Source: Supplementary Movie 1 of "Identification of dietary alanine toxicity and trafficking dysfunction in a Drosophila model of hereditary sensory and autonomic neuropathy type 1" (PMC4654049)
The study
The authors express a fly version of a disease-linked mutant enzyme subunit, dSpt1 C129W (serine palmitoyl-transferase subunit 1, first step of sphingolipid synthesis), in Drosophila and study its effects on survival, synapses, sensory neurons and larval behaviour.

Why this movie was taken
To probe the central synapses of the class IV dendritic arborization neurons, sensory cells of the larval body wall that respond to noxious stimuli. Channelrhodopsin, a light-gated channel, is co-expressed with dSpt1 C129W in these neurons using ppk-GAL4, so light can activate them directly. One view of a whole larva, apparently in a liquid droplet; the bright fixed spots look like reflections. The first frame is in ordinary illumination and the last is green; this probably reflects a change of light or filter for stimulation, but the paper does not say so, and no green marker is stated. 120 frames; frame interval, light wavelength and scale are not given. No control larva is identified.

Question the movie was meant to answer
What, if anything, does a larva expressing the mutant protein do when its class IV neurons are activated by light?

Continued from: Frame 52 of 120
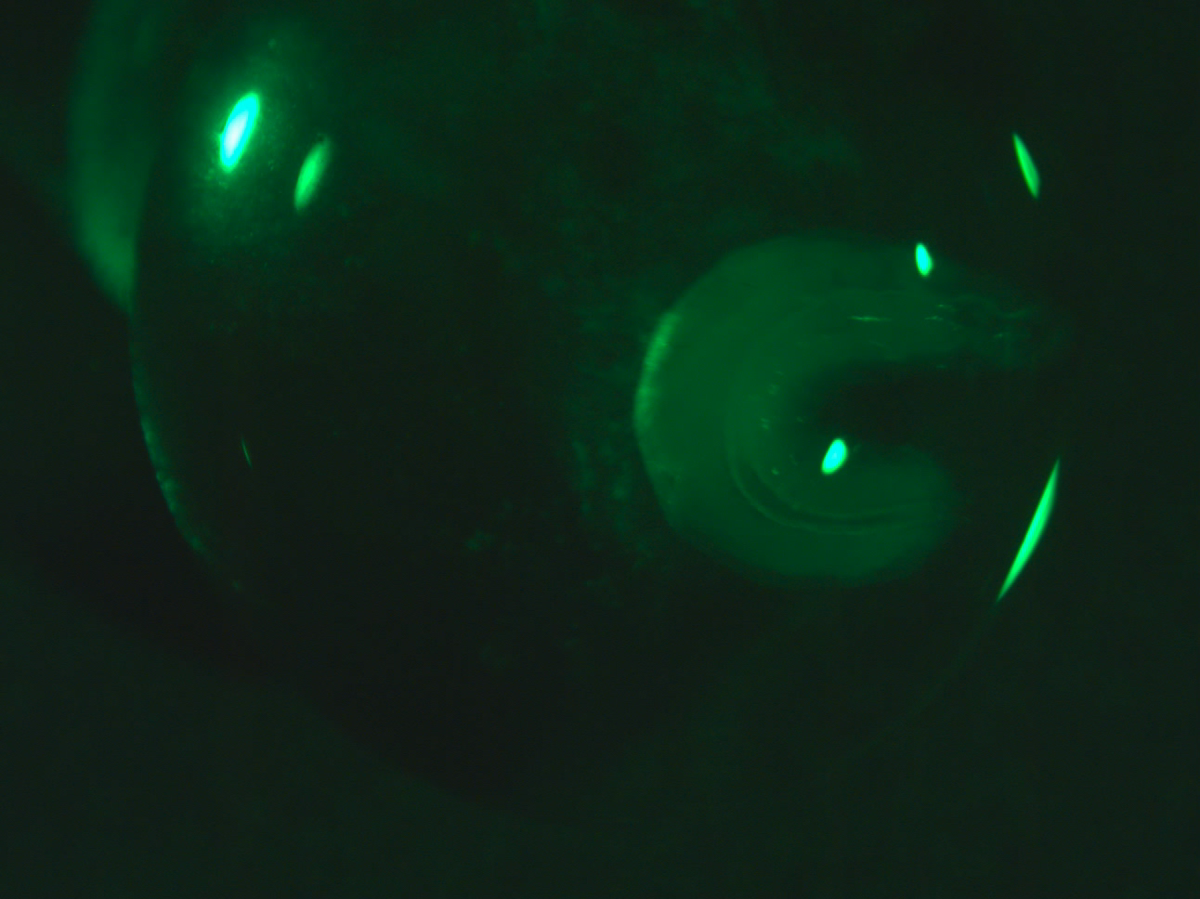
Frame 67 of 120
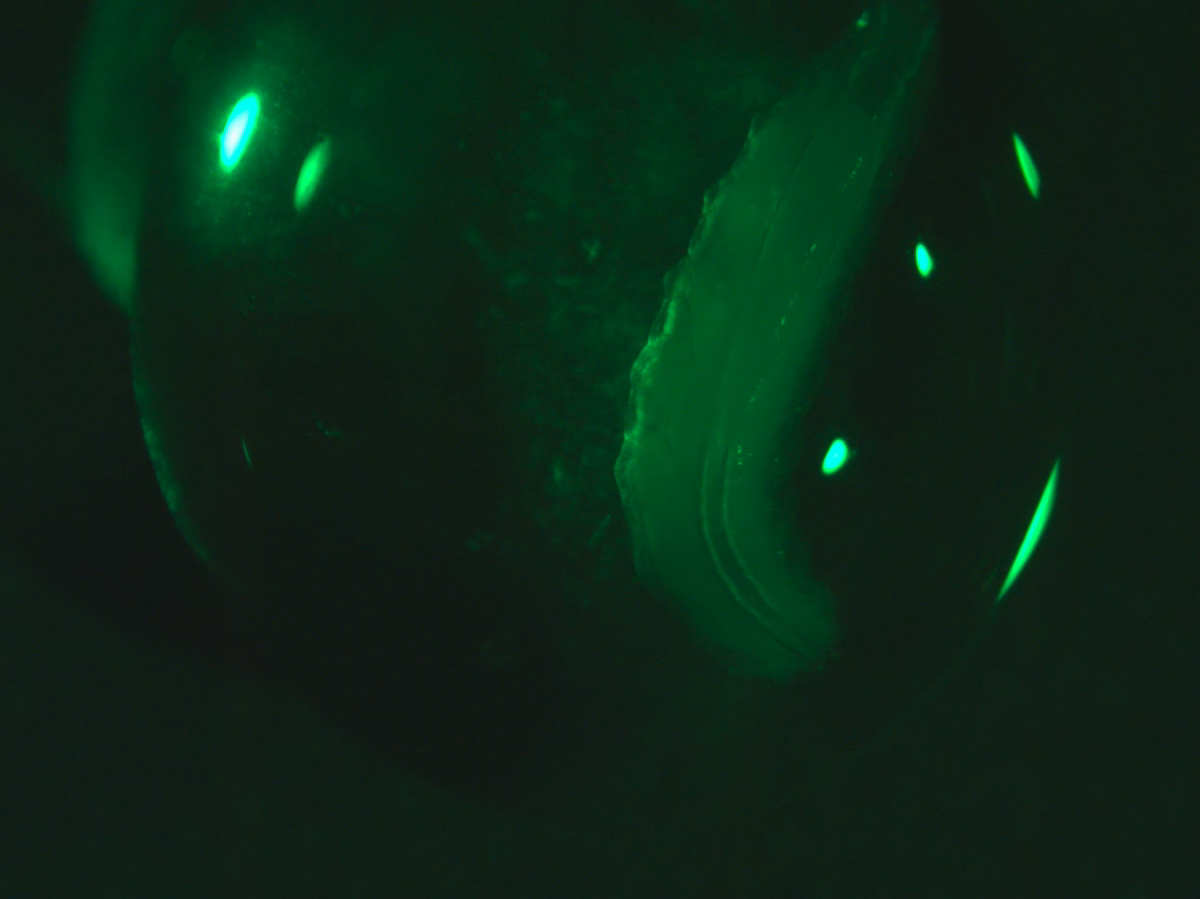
The larva is relaxing out of its second tight C and settling into slower, stepwise straightening, so the vigorous thrashing has subsided although the probable excitation light has not visibly changed. Most of the C opens within the first three frames. The broad curve then changes little until the tapered limb swings outward, leaving only a gentle bend in the other half. Cuticle along the formerly smooth outer flank gathers into many small folds, so muscles there are probably shortening while the inner-side muscles relax. Simple recoil of skin stretched by the bend could add to this.

The tracheal trunks stay between the flanks, nearer the inner one, so no roll accompanies the straightening.

If channelrhodopsin drove the thrashing, its output has not sustained the C or led to rolling. Channel desensitization, adaptation in the escape circuit or weak transmission from the mutant-expressing class IV terminals could each explain this, as could the end of a spontaneous struggle. Without a control, the decline cannot be assigned to dSpt1 C129W.

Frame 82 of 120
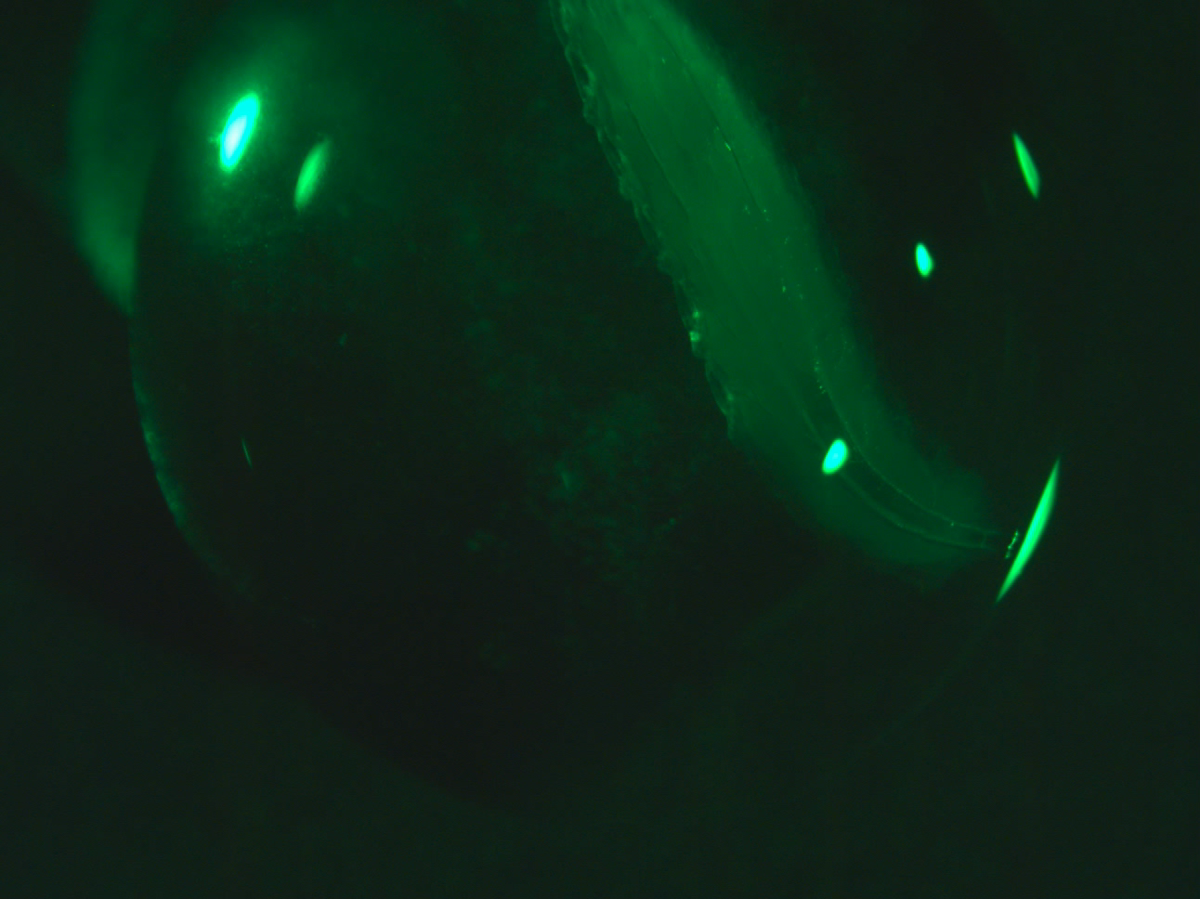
The larva is now turning slowly and steadily as a nearly straight body, so the strong one-sided contractions of the thrashing have not returned although the probable excitation light looks constant. The front part swings away from the inner side and out of view while the tail slides toward it. Both rotate in the same sense, so most of this is a pivot in the liquid, with only a little further opening of the bend. What curvature remains lies mainly in the rear, where muscles on the inner flank probably keep some tension. Fine folds persist along the opposite flank, consistent with mild shortening there or slack cuticle.

The tracheal trunks spread apart and the spiracles come into view, so the dorsal side turns slightly further toward us. This is a small axial twist, not a roll.

If channelrhodopsin is still driving the class IV neurons, their output now evokes no visible escape. Adaptation, weak transmission or a finished spontaneous struggle all remain possible.

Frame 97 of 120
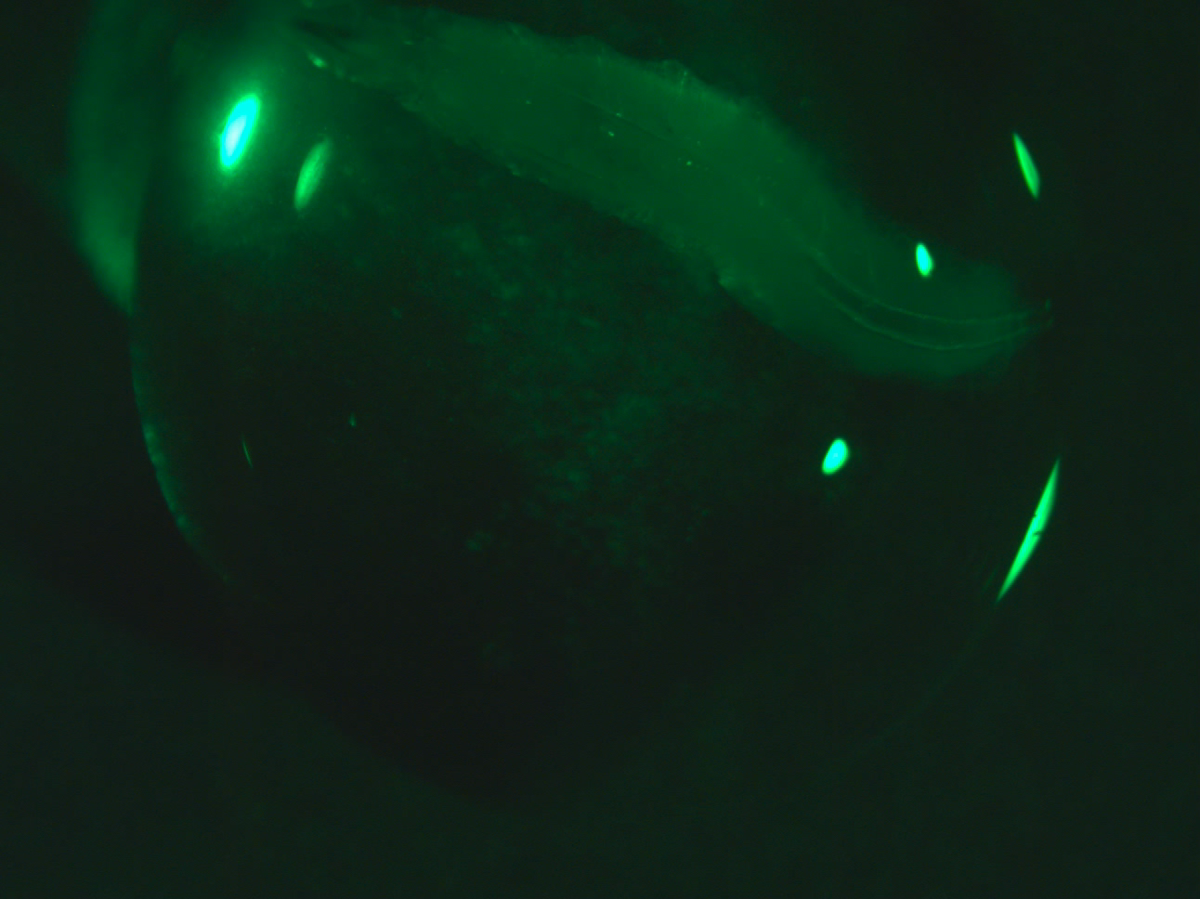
The larva is still pivoting slowly in the liquid, and a gentle opposite curve is developing in its front half, so that it ends in a shallow S. Head and tail swing in the same rotational sense, gradually and without a sudden curl, and the narrow front end returns to view. The rear keeps its bend while the front leans toward the other flank, so front and rear muscles probably receive different left-right drive, as in the earlier exploratory turns. Passive drag on a relaxed body could contribute.

Folds now roughen the front's outer, convex flank as well. This weakens my earlier use of such folds as evidence of local muscle shortening; some may simply be slack cuticle. The paired tracheal trunks stay between the flanks at the rear, with no sign of a roll.

The body thus remains mobile, but shows no renewed C-bend under the probable excitation light. Channelrhodopsin may no longer be evoking much escape output, but without a control, no defect at the mutant-expressing synapses can be inferred.

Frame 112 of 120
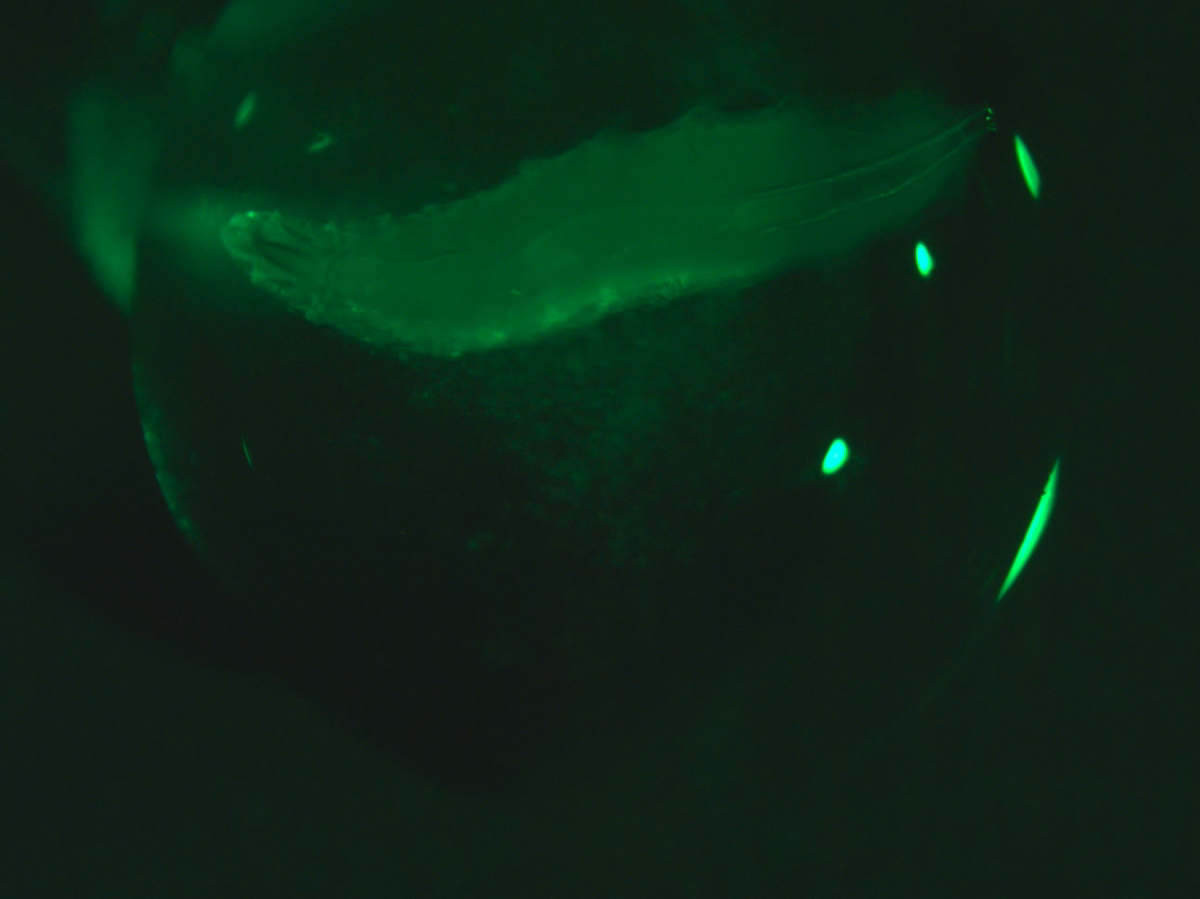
The larva is reversing its shallow S. Its front half now curves toward the flank it was leaning away from, and the old bend in the rear straightens out. Left-right motor drive has probably switched sides in the front segments, much as in the exploratory sweeps before the light change. The new front curve appears while the tail is still bent, and only afterwards do the posterior tracheal trunks straighten, so this is more than a rigid pivot. The whole body nevertheless keeps turning slowly in the liquid, head and tail swinging in the same sense. The head segments end blunter, with lengthwise creases, as expected if they are partly drawn in.

The trunks stay between the flanks and the spiracles are clearer, so no roll is evident. The brighter flank edge has no neuron-like pattern and is not evidence of class IV activity.

Under apparently constant probable excitation light, the larva makes coordinated but gentle bends. This weakens general exhaustion as the reason escape-like curling stopped, but it does not separate adaptation from impaired transmission at the mutant-expressing synapses.

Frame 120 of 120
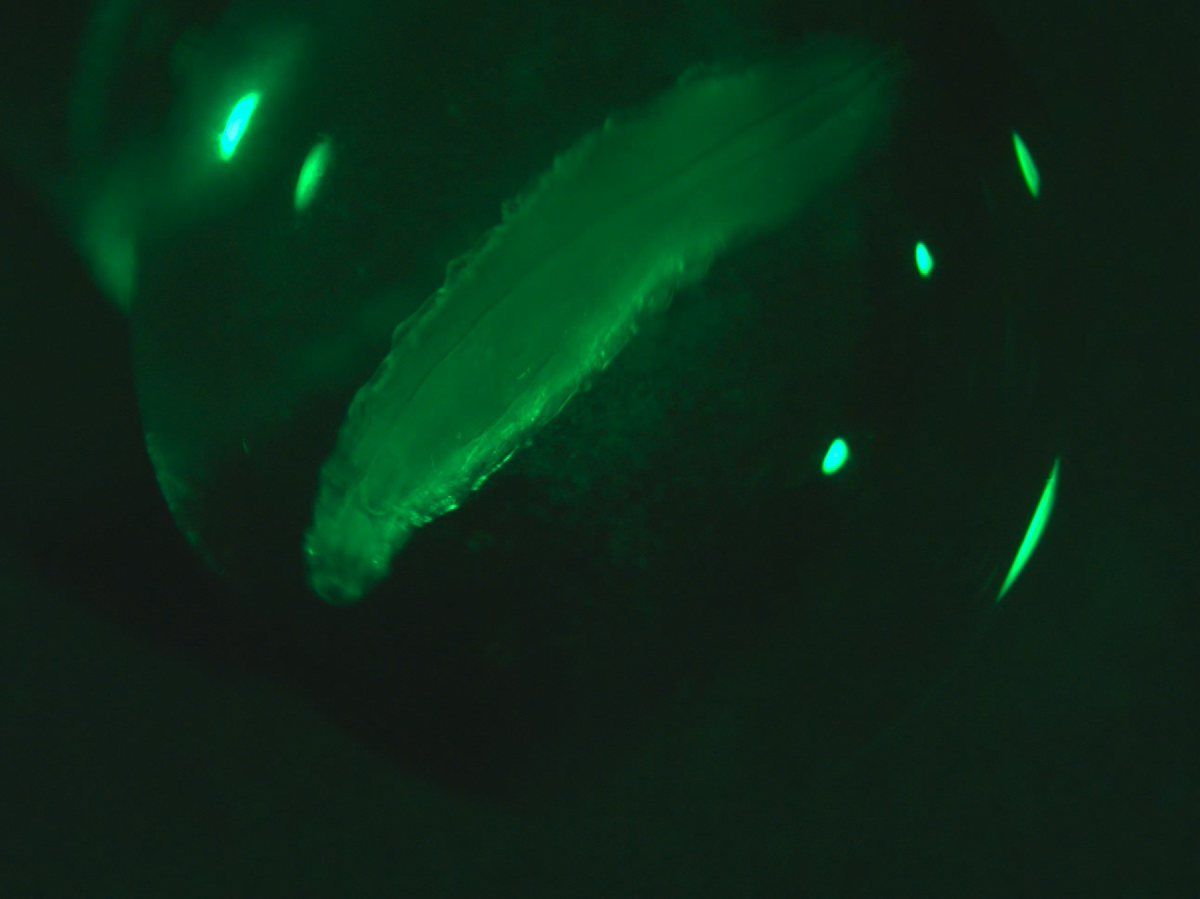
The larva ends the movie in exploration-like movement, not escape. Its front half straightens, then swings to the opposite flank in one quick move, and the inner cuticle gathers into folds. The narrow head segments then extend and draw back twice while the body turns more slowly. Local longitudinal muscles probably pull them in, and body-fluid pressure helps push them out. In the last step the head retracts as the tail slides toward it, so the whole body shortens. This could be a crawling-like stroke without grip, but no travelling wave can be followed.

The posterior tracheal trunks stay between the flanks, so there is no roll, and the bend is shallow.

Across the movie, strong curling follows the change to probable excitation light but fades while that light appears unchanged. That is compatible with class IV output still reaching motor circuits. Without a control or known stimulus timing, neither intact nor impaired transmission in dSpt1 C129W-expressing neurons is established.

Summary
Class IV neurons tile the larval body wall and send axons to the ventral nerve cord, where, from other work, their synapses recruit circuits for C-bending and corkscrew rolling. Channelrhodopsin should let light fire them directly, so behaviour reports indirectly on transmission from these dSpt1 C129W-expressing cells.

Times are frame numbers, as the interval is unknown. Under ordinary light (1–32) the larva bent slowly to either side, reaching about a right angle by 27, probably exploring. It changed little while the light was switched (33–36), then swung its front half the other way (37–40), starting as short-wavelength light briefly appeared (37–38) and continuing into probable fluorescence excitation (from 40). Under that light it snapped into a tight C (43), sprang nearly straight (44), thrashed to both sides and held a second tight C (50–52). It relaxed over 53–67, then pivoted and bent gently. It ended in shallow, exploration-like movement (113–120). The body rocked about its long axis during the thrashing (42–50), but no completed roll was seen.

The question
Partly. After the change to probable excitation light, this larva curled tightly at 43 and 50–52, more strongly than its right-angle bends before it (27–36). It then calmed while that light looked unchanged (53–120). No sustained corkscrew roll appeared: the tracheal trunks, faint but readable near the tail even around 43, swung between the middle and the outer flank and back. A very quick roll between two frames cannot be excluded.

The curls are compatible with class IV output reaching motor circuits. They do not prove it, because the reversal began before the final light, native light avoidance or struggling could look similar, and stimulus timing is unknown. Without a control larva, the movie cannot show whether dSpt1 C129W weakens the response.

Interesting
First, curling faded under apparently constant light (53–120) although coordinated bending continued. This could reflect channelrhodopsin desensitization, circuit adaptation or depleted output at mutant-expressing terminals. The fading is clear, its cause uncertain. Repeated light pulses with class IV calcium imaging, in mutant, wild-type dSpt1 and no-retinal larvae, could separate these.

Second, the larva made tight C-bends to opposite sides (43, 50–52) with only partial axial turns. From other work, optogenetic class IV activation typically gives bending with rolling, while bending persists when command-like Goro neurons for rolling are silenced (PMC5869015). Command for bending may thus have been reached without that for rolling, or liquid may have denied the body grip. I am moderately sure of the behaviour, much less of the reason. Comparing larvae on agar and in droplets, across light intensities, would test this.

Third, front and rear segments often bent to opposite sides (17, 38, 97), and one bend moved backward (20–34). Left-right motor drive may be set separately along the body and passed between segments, although passive drag could contribute. I am moderately confident; imaging muscle calcium during turns would test it.

